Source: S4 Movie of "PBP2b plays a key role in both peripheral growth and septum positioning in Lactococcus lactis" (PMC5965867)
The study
L. lactis is an ovoid bacterium that both elongates and divides. The authors use fluorescent fusions, penicillin-binding protein mutants, β-lactam antibiotics and electron microscopy to study how the cell wall enzyme PBP2b and the cytoskeletal division protein FtsZ behave in growth and division.

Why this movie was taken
It is an additional example of FtsZ during ordinary growth, without antibiotic-induced filamentation. Live cells of strain NZ3900, treated as wild type, carry a multicopy plasmid expressing FtsZ fused at its C-terminus to the yellow fluorescent protein Venus, induced with nisin. They grow on an agar pad of diluted M17G medium with nisin. Single panel, epifluorescence only: yellow shows FtsZ-Venus and cell outlines are not marked; S3 Movie appears to be the matching phase-contrast view. The methods give one picture every 10 min for 90 to 120 min; the file repeats about 9 distinct images. No clock or scale bar is seen in the two frames checked.

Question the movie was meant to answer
Where is FtsZ in growing cells, and does its arrangement change over time?

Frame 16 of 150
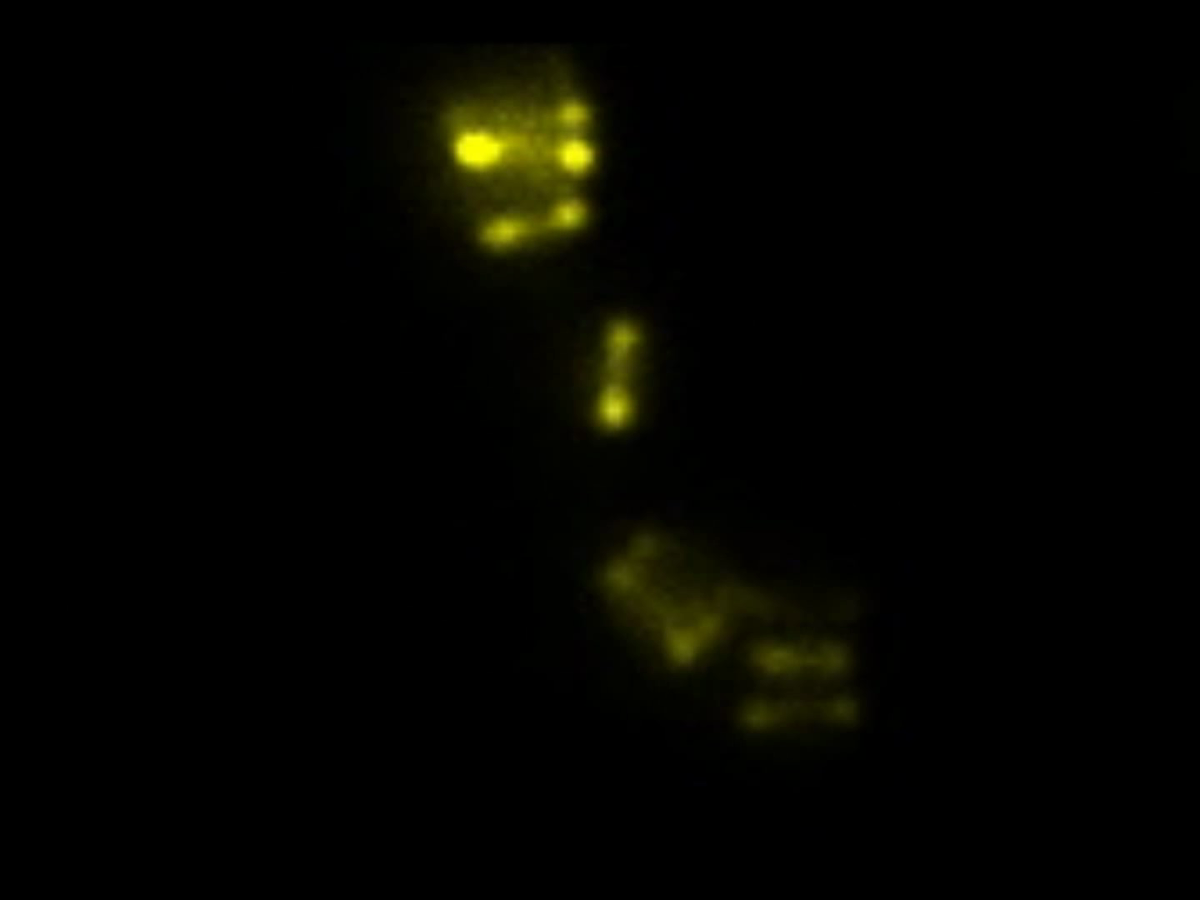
FtsZ, the bacterial tubulin relative, assembles from GTP-bound subunits into membrane-tethered filaments that form a ring where the cell will divide. This Z-ring recruits the division machinery, including enzymes that build the septal wall. *L. lactis* also elongates by inserting wall near midcell, in work on this and other ovoid bacteria, so FtsZ position bears on both growth and division. As a septum closes, FtsZ generally has to leave the old ring and assemble at the new equators of the two daughters. Here FtsZ-Venus tests whether that cycle appears in unfilamented cells.

Several cells already hold assembled FtsZ: bars with brighter ends recur across the group. That is what a ring looks like from the side, because more labelled filament lies along the line of sight at its two edges. In the tilted cell, FtsZ formed a single bar near midcell in the opening image and now has a fainter partner on one side, so a second ring is probably forming. Set against the matching phase-contrast view, the two parallel bars of the lower group share one cell, one near its shallow waist and one within its lower half. The upper group is far brighter, with haze between its bars, probably reflecting uneven plasmid expression and unassembled or out-of-focus fusion. Brightness therefore says little about division stage.

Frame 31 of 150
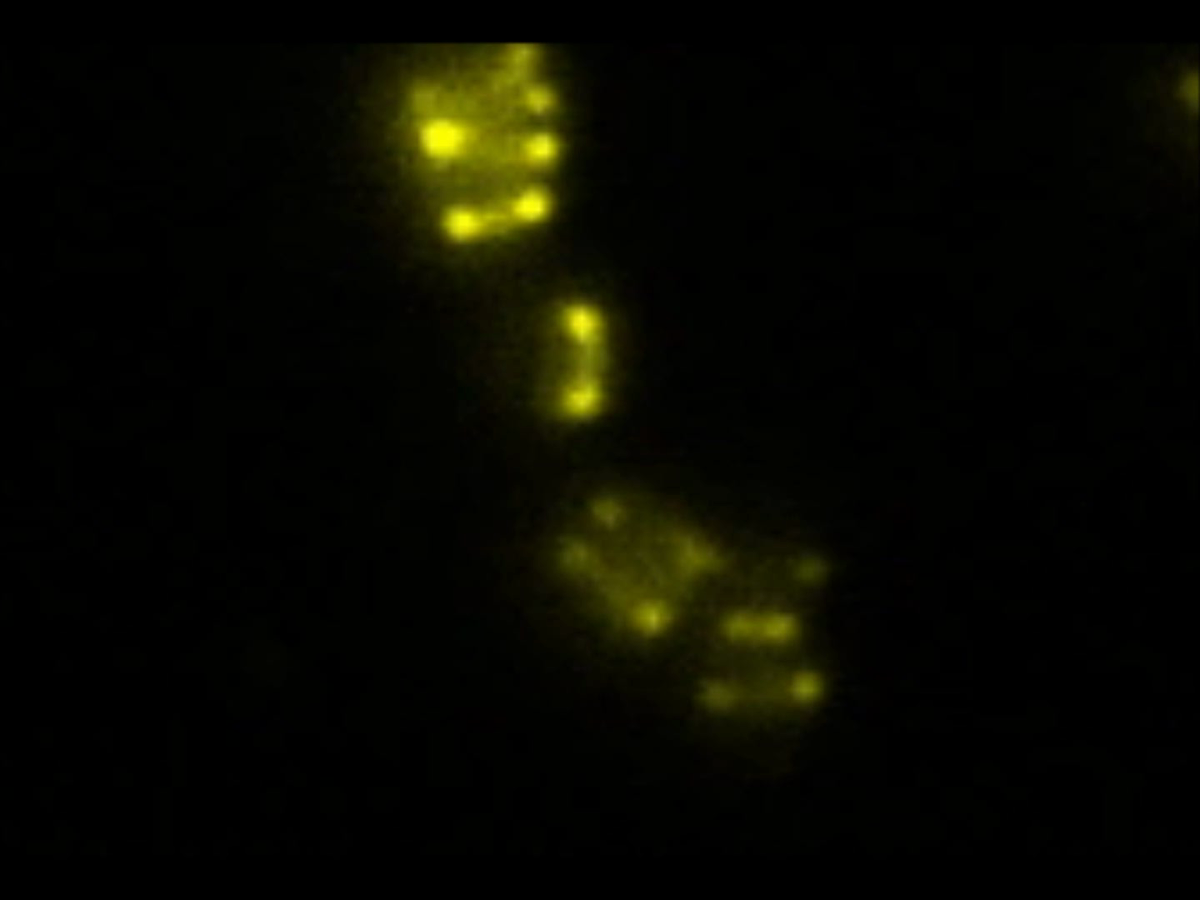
One division site now appears to be constricting while FtsZ in other cells holds a full-width ring. In the dim lower group, the middle FtsZ bar shortens by roughly a third and its two edge foci draw together, as a Z-ring seen side-on should when the septum grows inward. Ring tilt or uneven loss of filament could also contribute. The bar below it keeps its width and lies slightly farther away, while a focus sharpens on the opposite side. This suggests an old septum flanked by assemblies at the future daughter equators, with FtsZ already there before the old ring has gone, though unmarked outlines leave this unproven.

The neighbouring tilted assembly now resolves into four foci, probably two parallel rings. The isolated bar and the upper pairs brighten without narrowing, so these rings persisted over about one 10-min interval. More fusion protein may contribute, but focus or exposure could too.

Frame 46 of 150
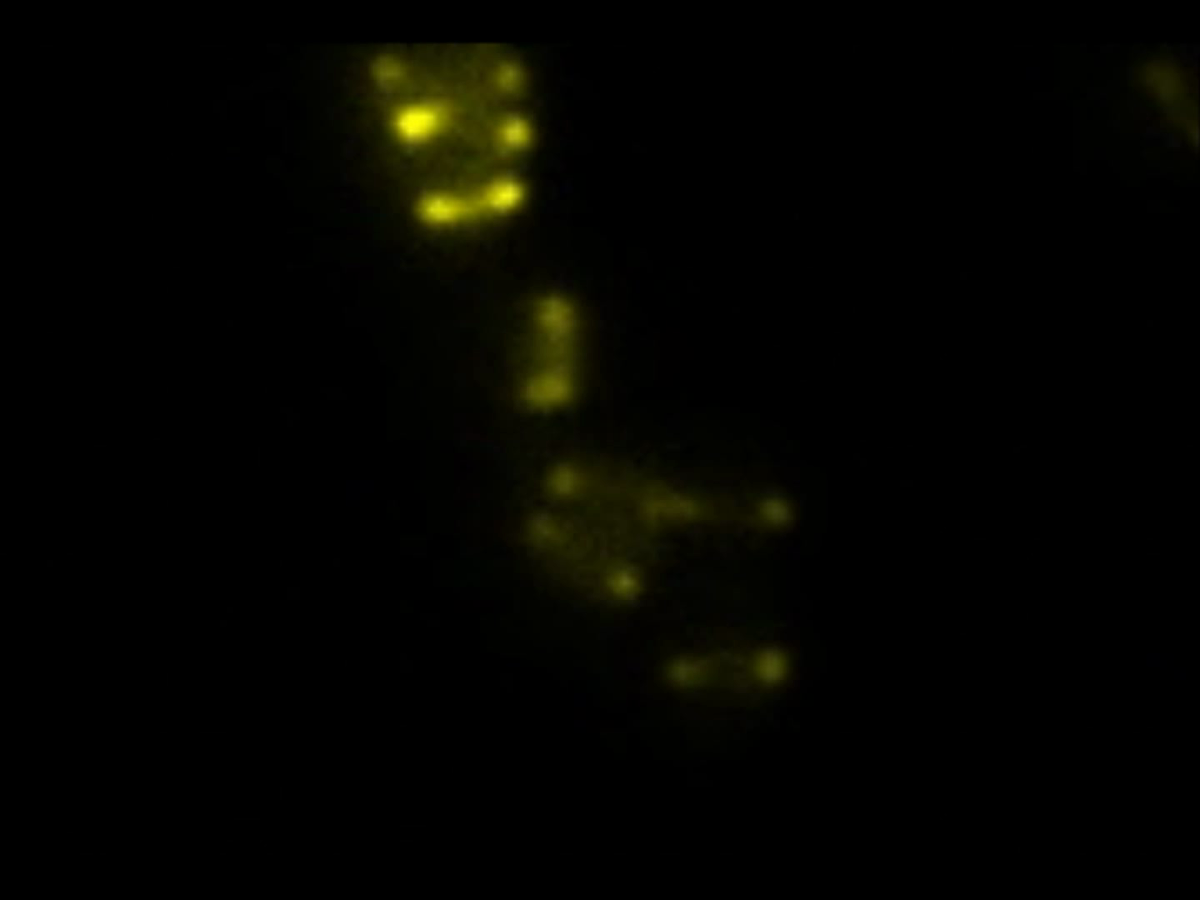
FtsZ has now left the constricting site in the lower group, while the assemblies on either side persist. The narrowed middle bar is gone within about one 10-min step. The bar below it keeps its full width, and the focus on the opposite side now ends a faint bar that is probably a second ring, although its far end overlaps a neighbour's focus. These flanking assemblies have moved about a third farther apart, as expected if the two daughters elongate between their new equators. This strengthens the earlier reading of an old septum between two new division sites. FtsZ subunits released from the old ring probably join the new ones, but the fusion cannot show that transfer, nor whether the septum has sealed.

The isolated ring dims and its ends broaden without coming closer together, and the upper pairs also hold their widths. Dimming across most of the group suggests bleaching, focus or exposure rather than coordinated ring disassembly.

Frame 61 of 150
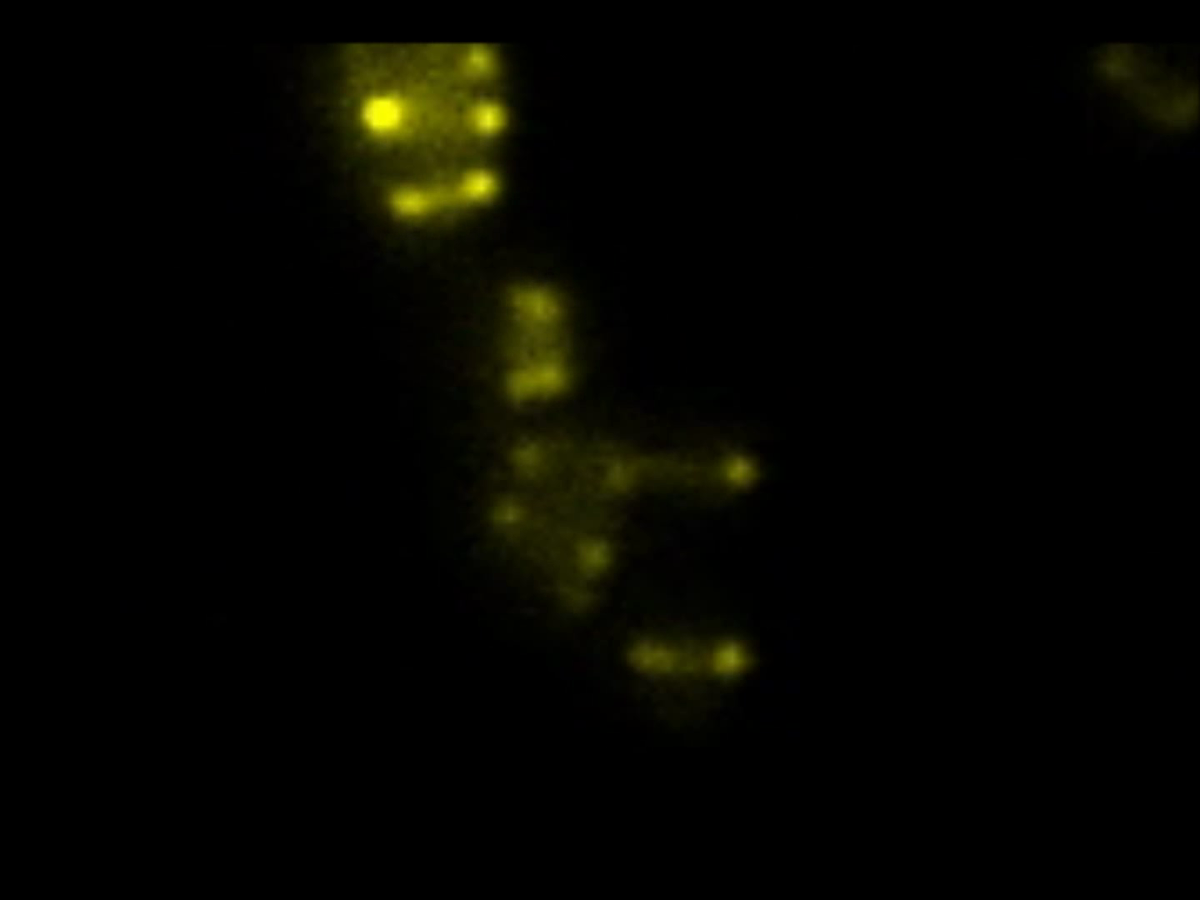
FtsZ in the isolated cell is probably reorganising from one ring into two closely spaced ones. Its ends stay about as far apart, so it is not constricting, but each widens along the presumed cell axis and the lower end begins to look double. This continues the broadening seen one interval ago, when the signal was dimmer, so higher brightness alone does not explain it. Ring tilt or focus could mimic the change, and two rings are not yet resolved.

In the lower group, the new rings persist while the wall between them apparently continues to lengthen. They lie roughly a fifth farther apart, neither has clearly narrowed, and no FtsZ has returned to the old site between them. This fits daughters elongating before their own septa constrict. In the tilted cell, a faint FtsZ focus appears just beyond the lower ring, on the side away from the upper one, and may be the start of a third assembly.

The bright upper group keeps two full-width rings within stronger haze, but its topmost pair loses a distinct left focus. Local disassembly is possible, though haze and the image edge obscure it. The shared sideways shift is drift, not growth.

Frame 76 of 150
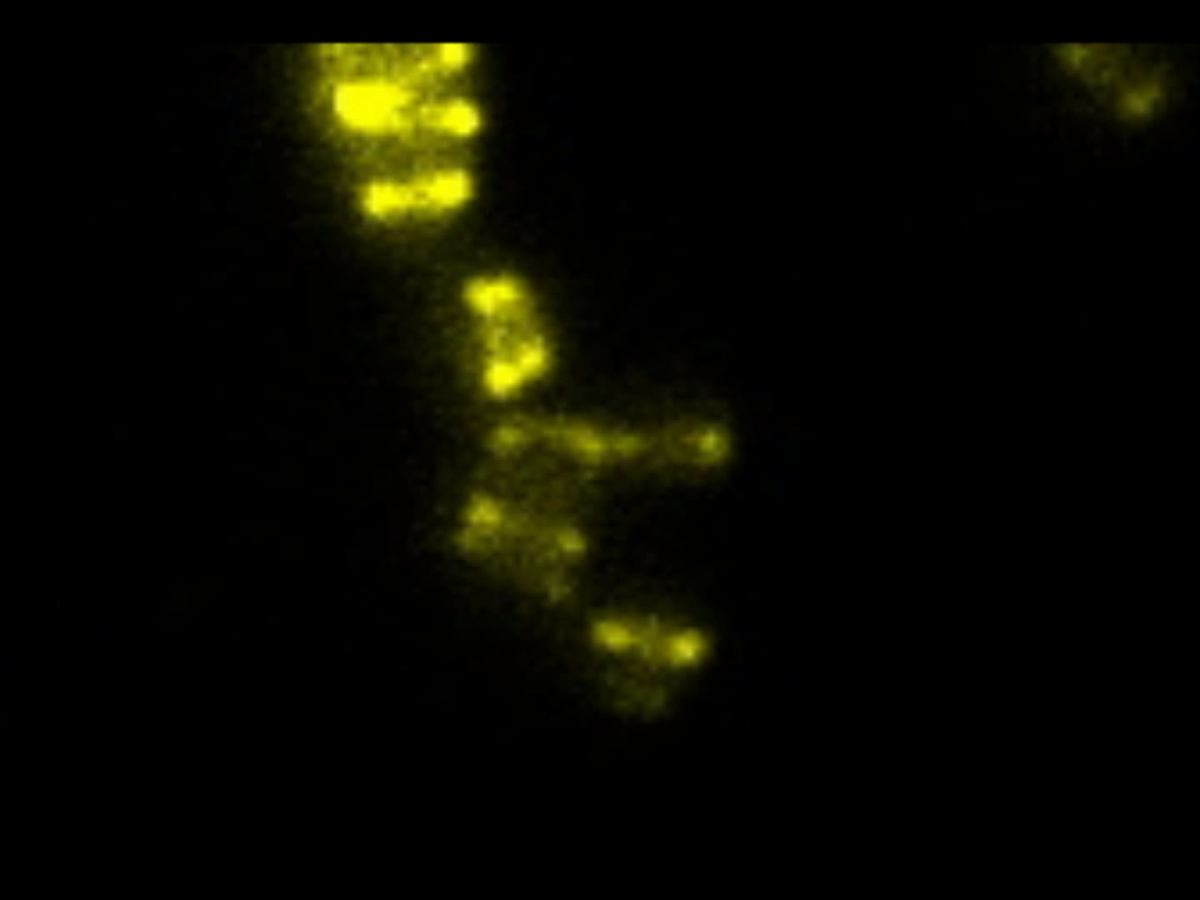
FtsZ in the isolated cell is now more clearly divided between two closely spaced assemblies. The lower edge resolves into two foci and the upper edge into a broad, nearly double one, while the edges stay about as far apart. This strengthens the two-ring reading: one division zone is probably splitting toward two new equators without visible constriction. The foci lie obliquely, so a tilted or partly helical intermediate remains possible.

The neighbouring tilted cell may show a later stage of the same process. Its two presumed rings lie roughly a quarter farther apart, as expected if wall is being added between them. The faint focus beyond its lower ring persists, so a third assembly on that side is becoming more likely; the lower ring may then be the old division site, with newer ones on both sides. In the lower group, the flanking rings separate by only about another tenth and the bottom one narrows only slightly, so elongation still precedes clear constriction there.

FtsZ in the upper group keeps its full-width lowest ring. The left focus above broadens inward, perhaps through added filament, but saturation obscures this. Brightening in every cell suggests focus or exposure, possibly with more fusion protein, rather than coordinated assembly.

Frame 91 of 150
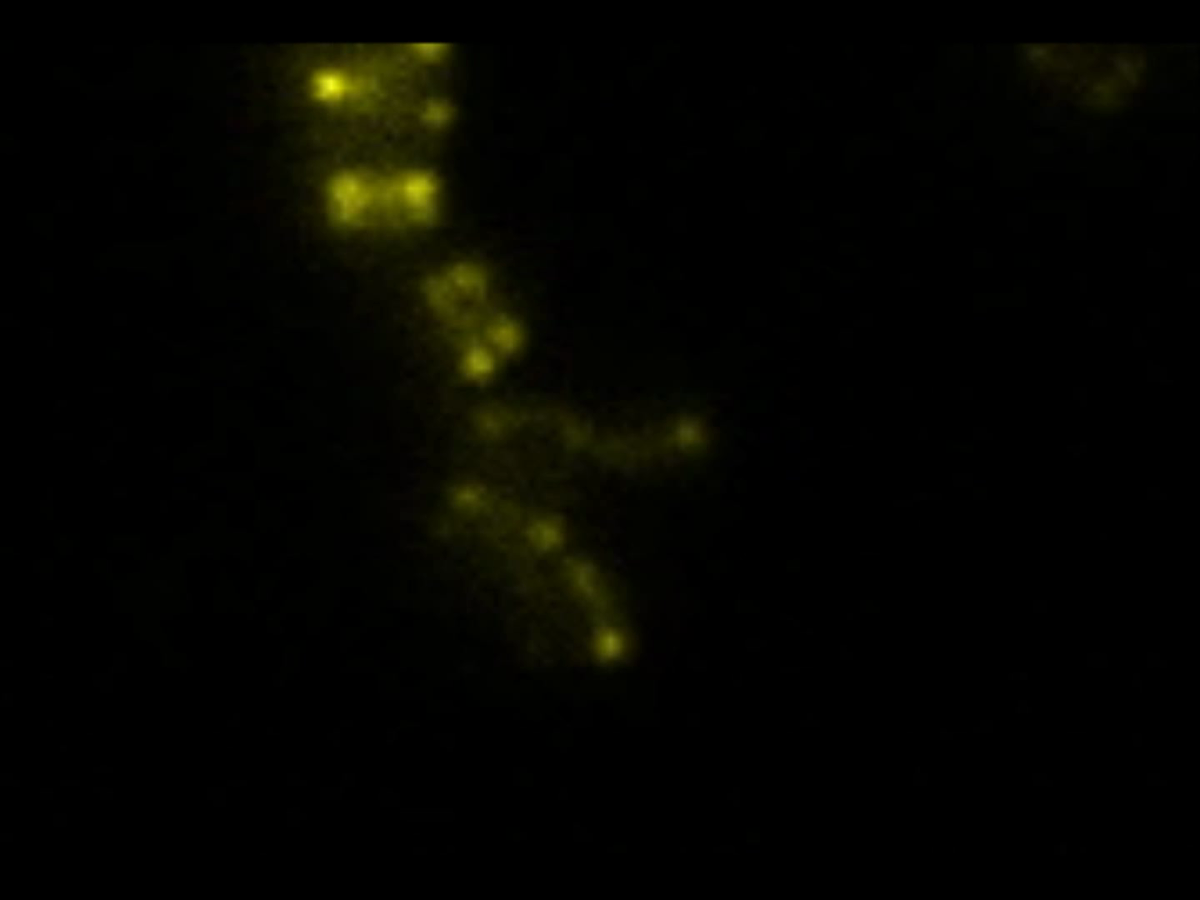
The lowest daughter cell has probably swung around the junction with its sister, as expected when a finished septum starts to split and the cells hinge apart. Its ring turns by roughly 55°, with its edge foci equally far apart, and the faint unassembled FtsZ beyond it moves around to the same extent. The whole cell therefore seems to rotate, rather than FtsZ building a new structure. This suggests septation was far advanced after FtsZ left the old site, though cell outlines would be needed to confirm it.

In the upper group, FtsZ in the lowest ring spreads along the presumed cell axis without narrowing, even though the signal is dimmer. It may be starting the reorganisation seen in the isolated cell, whose lower edge now shows two distinct foci; defocus could contribute. The inward broadening reported above it last time is gone, so saturation probably exaggerated it. The tilted cell's ring spacing is unchanged, and the group-wide dimming is probably focus, exposure or bleaching.

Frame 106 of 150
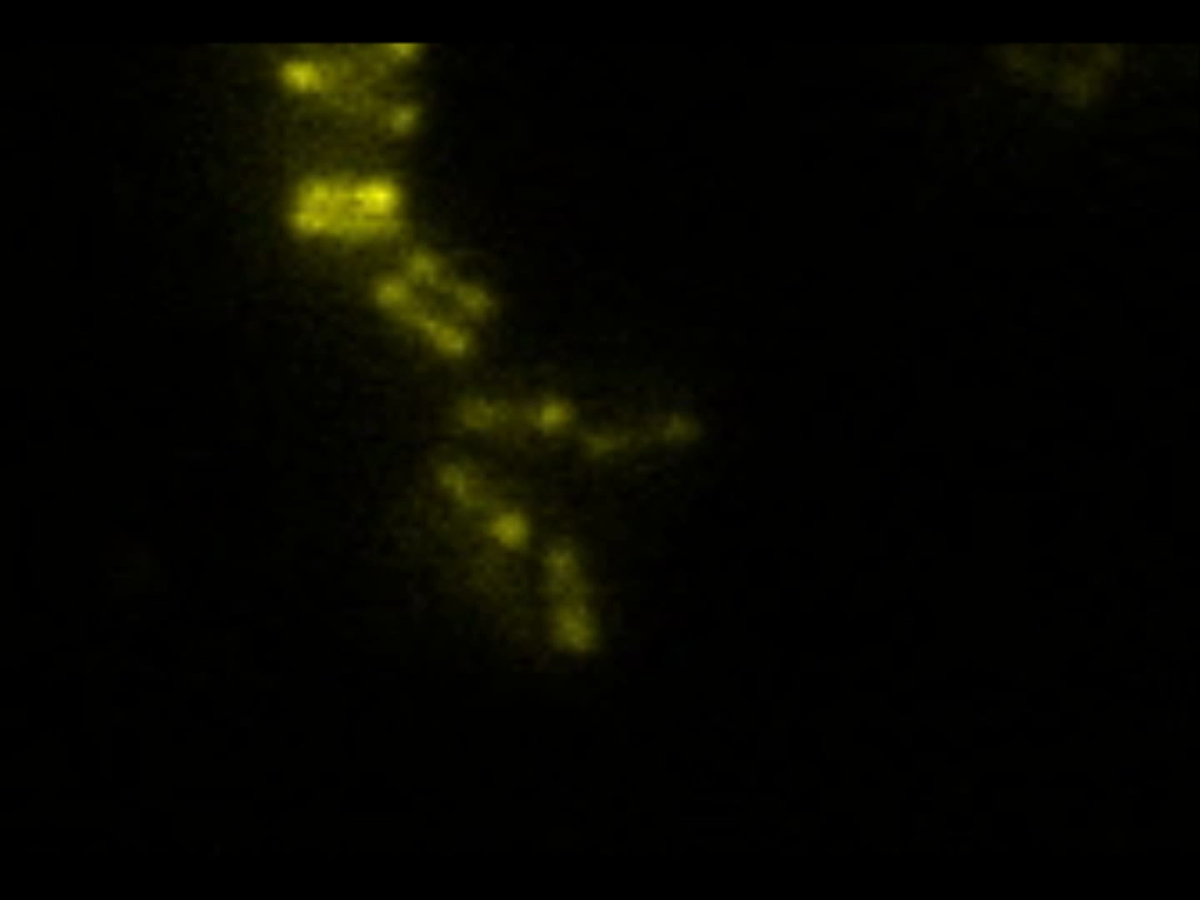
FtsZ in the isolated cell now forms two nearly parallel rings, which supports the earlier splitting reading and weakens the idea of a helical intermediate. Its four foci are joined lengthwise into two bars about a quarter farther apart than before. The pattern turns by some 20°; the phase-contrast view shows the cell itself turning. FtsZ in the upper group's lowest ring follows the same course, its broadened band resolving into two closely spaced, full-width bars.

Neither pair has a visible narrowed ring between it, unlike the old constricting site in the lower group, although at this spacing a small one could be missed. FtsZ filaments are probably relocating toward future daughter equators as new wall separates them; in *Streptococcus pneumoniae*, nascent FtsZ rings move out from the septum with MapZ in this way [PMC6386697].

The tilted cell's lower ring has probably begun to constrict. Its edge foci draw about a quarter closer, and it lies where the phase-contrast outline bends inward. Its distance from the upper ring is unchanged, and a change in tilt could contribute. In the lower group, ring spacing no longer reports growth because the sisters now lie at an angle; the phase-contrast outlines show the upper sister lengthening by some 7%. The lowest daughter turns only slightly further, suggesting that most of its hinging was abrupt.

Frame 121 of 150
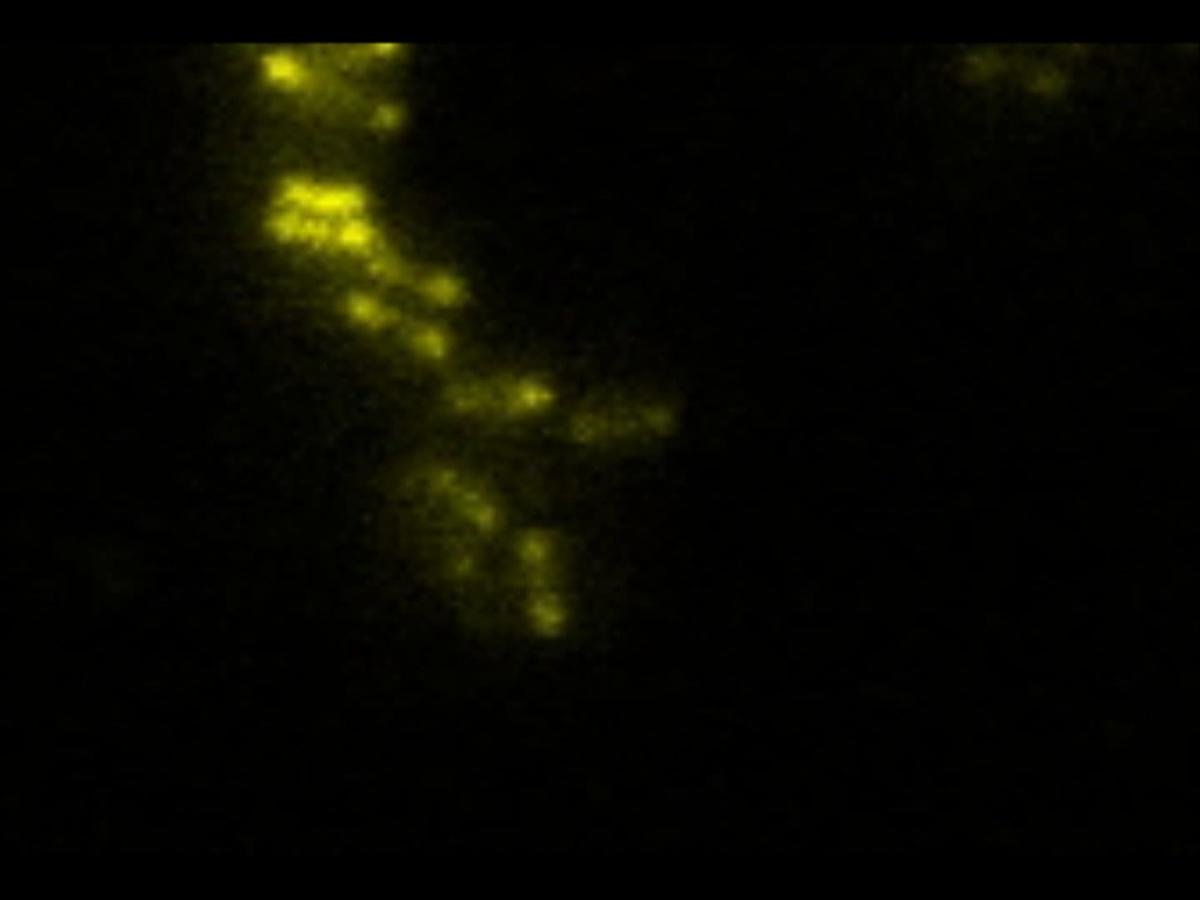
FtsZ in both recently split assemblies stays in two rings that keep separating, so division zones are moving apart without clear constriction. In the isolated cell, the rings lie roughly a fifth farther apart and still end in four distinct foci, while the pair turns only another 10-15°. In the upper group's lowest pair, a darker gap now divides the bars. New wall inserted between the rings probably carries or guides them toward the future daughter equators. The upper bar of that pair looks slightly shorter, but tilt and haze make early constriction a weak reading.

The tilted cell's lower ring shortens by about another fifth, at an inward bend of its phase-contrast outline, so constriction there is now the better reading. The upper ring lies about a tenth farther away. On the other side, the faint focus first seen several intervals ago is again distinct within the far half of the cell. The cell therefore probably holds an old septal ring between two assemblies for its future daughters, the arrangement seen earlier in the lower group, though the far one is only a focus at one edge of the cell.

The lower daughters' rings hold most of their widths. The phase-contrast outlines show both cells still lengthening, by roughly 4-6%, so they elongate without clear constriction here.

